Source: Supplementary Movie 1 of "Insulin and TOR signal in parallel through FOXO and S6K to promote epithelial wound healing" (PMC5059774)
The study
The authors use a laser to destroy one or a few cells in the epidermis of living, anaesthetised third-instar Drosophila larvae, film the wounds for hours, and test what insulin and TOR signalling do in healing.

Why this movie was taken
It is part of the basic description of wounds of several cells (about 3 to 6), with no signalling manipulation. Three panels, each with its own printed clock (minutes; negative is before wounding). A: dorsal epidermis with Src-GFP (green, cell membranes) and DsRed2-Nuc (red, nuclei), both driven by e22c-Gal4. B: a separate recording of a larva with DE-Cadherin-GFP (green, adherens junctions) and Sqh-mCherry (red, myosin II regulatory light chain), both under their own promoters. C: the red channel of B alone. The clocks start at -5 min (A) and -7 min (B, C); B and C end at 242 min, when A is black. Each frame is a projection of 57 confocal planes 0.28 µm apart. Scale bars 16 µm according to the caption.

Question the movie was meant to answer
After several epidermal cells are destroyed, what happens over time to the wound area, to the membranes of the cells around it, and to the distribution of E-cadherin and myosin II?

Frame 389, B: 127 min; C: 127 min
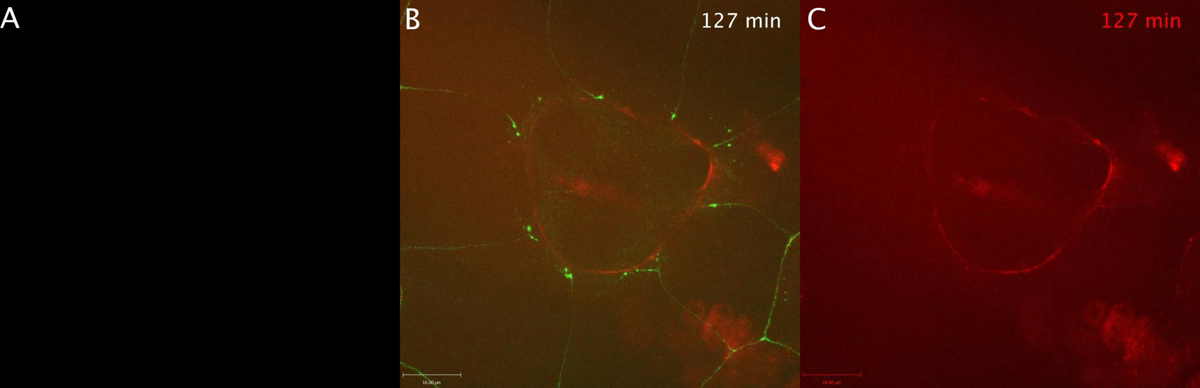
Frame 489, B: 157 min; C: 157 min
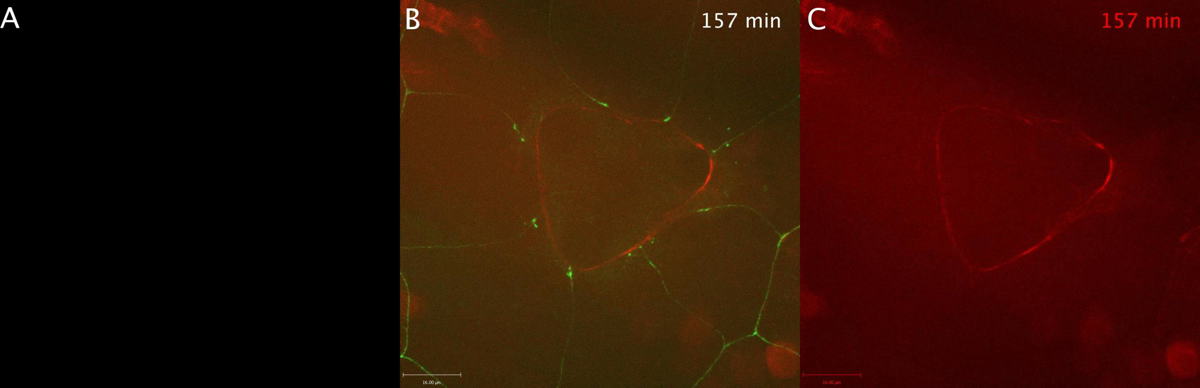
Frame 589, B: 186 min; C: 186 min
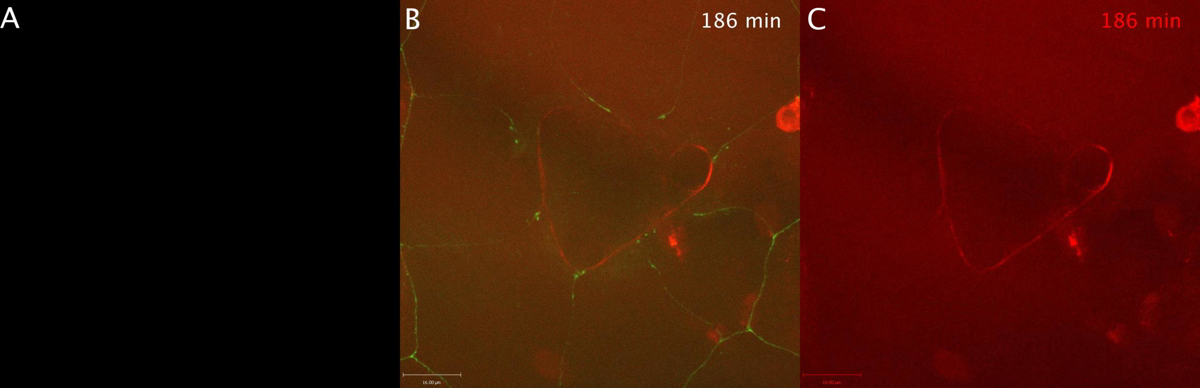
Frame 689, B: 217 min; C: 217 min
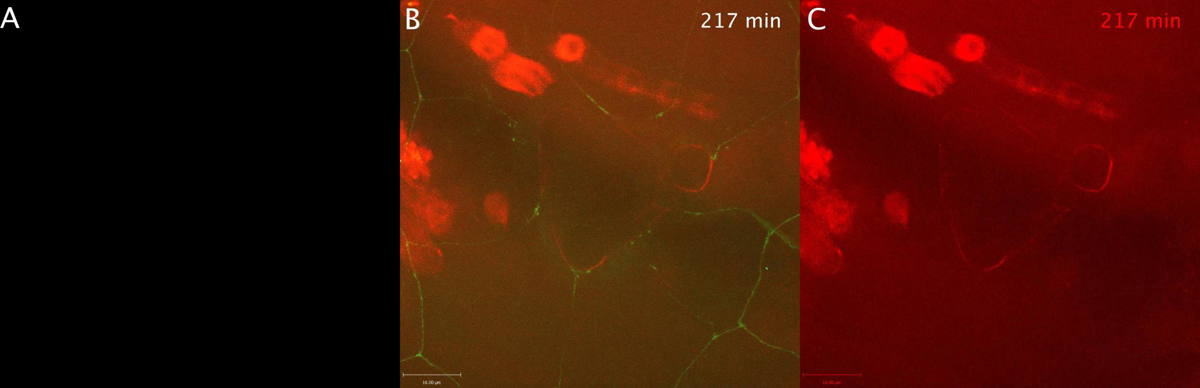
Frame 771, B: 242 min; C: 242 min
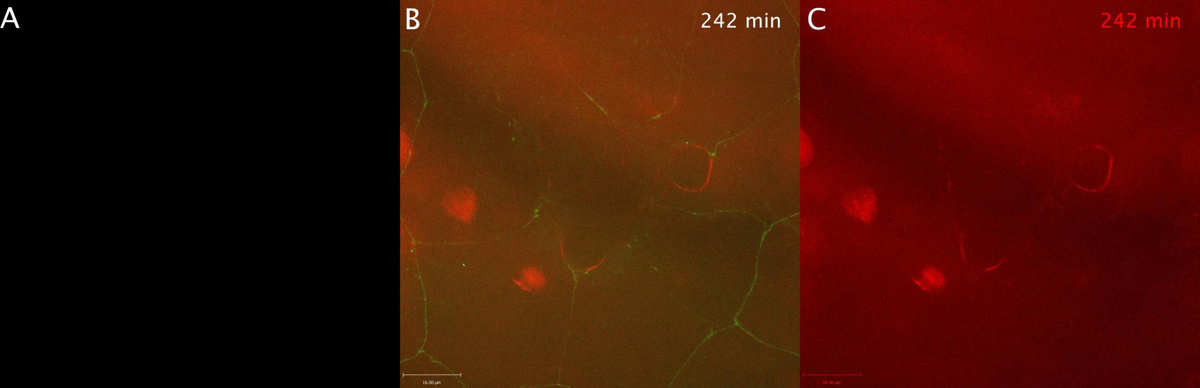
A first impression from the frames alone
A separate small myosin ring closes around one dead cell's dark disc and outlasts the main cable. Frames: by 177 min a faint arc bridges the corner, making a ring about 12 µm wide that stays in place to 242 min and keeps its myosin while most of the main cable disappears. It matches one round dark disc in the E-cadherin background. Inference: survivors met around an incompressible remnant, probably a dead nucleus, and split one wound into two closures. An extrusion-like collar that expels the remnant, or a phagocytic cup, is also possible. The other two discs get no such ring.

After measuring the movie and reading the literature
Small myosin ring splits off beside one wound
In one filmed fly-larva wound, one corner of the closing myosin cable pinched off into a separate 12-13 µm ring around a dark disc, probably the nucleus of one of the three killed cells, and the ring stayed there without shrinking until the film ended.

The claim kept is narrow: in one larva, at 1 of 3 killed cells, the wound cable pinched off a small lasting myosin ring. Its cause is untested, because this recording has no nuclear or membrane marker and no z-sections, and no comparable wound was available.

The laser left three dark discs in the E-cadherin background, one per killed cell, under the laser spots. They are probably dead nuclei: the supplement describes killing cells by ablating only their nuclei, and in the separate larva of panel A marked dead nuclei stay in place.

The ring is real. From about 177 min an arc crosses the corner at the right-hand disc. A circle fit gives 12.9 µm at 175 min and 12.4 µm at 242 min, without drift. The inner arc is at background in 19 of 19 samples before 175 min and above it in 35 of 36 from 178 min. It fills in from both ends of the old cable, though the last sector stays faint. Five of five disc fits at 64-118 min match its place and size; other fits differ by up to 3 µm, and one at 188 min is half the size.

Two measurements go against the first account. The thick side of the ring loses half its contrast while the bottom corner of the main cable does not fade. And the tempting wider claim, that the cable snags on every dead nucleus, fails: it holds at the right disc, roughly at the upper-left one, but at the lower one the cable keeps moving inside the disc's outline. The wound area slows but does not stop falling.

The best reading is that this nucleus held up the cable and the survivors met behind it. Two separate edges with a gap at frames 551-601 fit. Engulfment by neighbours is the strongest rival and could look the same from above; the paper shows neighbours taking up debris. A blood cell lies on the disc just before the arc appears but then moves off. The lack of constriction speaks against extrusion.

No other opened myosin movie shows a closed ring (0 of 2 movies, 3 wounds); one FOXO-overexpressing wound has an inner arc. The source text and figures seen do not mention it, but Figs 2-10 were not viewed. The nearest opened paper, PMC479041, reports healing round and engulfment of debris, without myosin or a ring. Six searches found nothing equivalent. A nuclear marker with cross-sections in several wounds would decide.

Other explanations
1. Engulfment of the nucleus by epidermal neighbours, 30%. For: the paper shows neighbours engulfing debris; Src-GFP gathers round one dead nucleus in panel A. Against: the ring is continuous with the old cable in projection and does not shrink or move for 65 min. Without z-sections a cup and a flat ring look alike.
2. Haemocyte on or round the nucleus, 10%. For: a bright blood cell lies on the disc at frames 543-549, just before the arc appears at 551; Sqh-mCherry is expressed in all cells. Against: the bright body is elsewhere at 551, and the arc is thin and fills in from both cable ends over 50 min.
3. Extrusion-like collar, 7%. Against: 12.9 to 12.4 µm, almost no constriction; the authors say destroyed cells are not extruded.
4. Projection, focus or display artefact, 5%. Against: fixed place and size over about 36 time points while haze and blood cells change. For: background and contrast shift near 551, so a dim earlier arc cannot be fully excluded, though medians of earlier frames show none.
5. Coincidence of a sharp cell corner with the disc, or general slowing of the cable from photodamage or myosin loss, 3%.

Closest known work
Nearest opened: PMC479041 (passages): larval puncture wounds, epidermis spreads along or through a debris plug and engulfs debris. Same: healing round and uptake of remnants. Differs: puncture wounds in fixed tissue, no myosin, no ring. Source PMC5059774 (opened, passages): same wound; one cable and debris engulfment, no side ring. PMC6352908 (opened, passages): review; continuous cable in laser wounds, plasmatocytes take up debris; no side ring. Abstracts only, not opened: PMC4510701 and PMC4309897 (gap shape and non-adherent gaps in closure), PMC8728012 (haemocytes spread on larval wounds). Left as new: one live case of a wound cable pinching off a lasting, nucleus-sized myosin ring.

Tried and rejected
Claim that the cable snags on all three nuclei: rejected, 1 clear, 1 approximate, 1 against. Circles fitted to the cable corners: right 6.2 µm by 166 min (7.1-8.0 µm earlier), upper-left 7.9 µm, lower 9.6-19 µm with a displaced centre. Claim that the ring keeps its myosin: rejected, the thick arc halves while the bottom corner of the cable does not fade. Early free disc fits locked on larger contours. Panel A nuclei could not be segmented cleanly for a size comparison. First zoom of S2 was saturated and was redone.

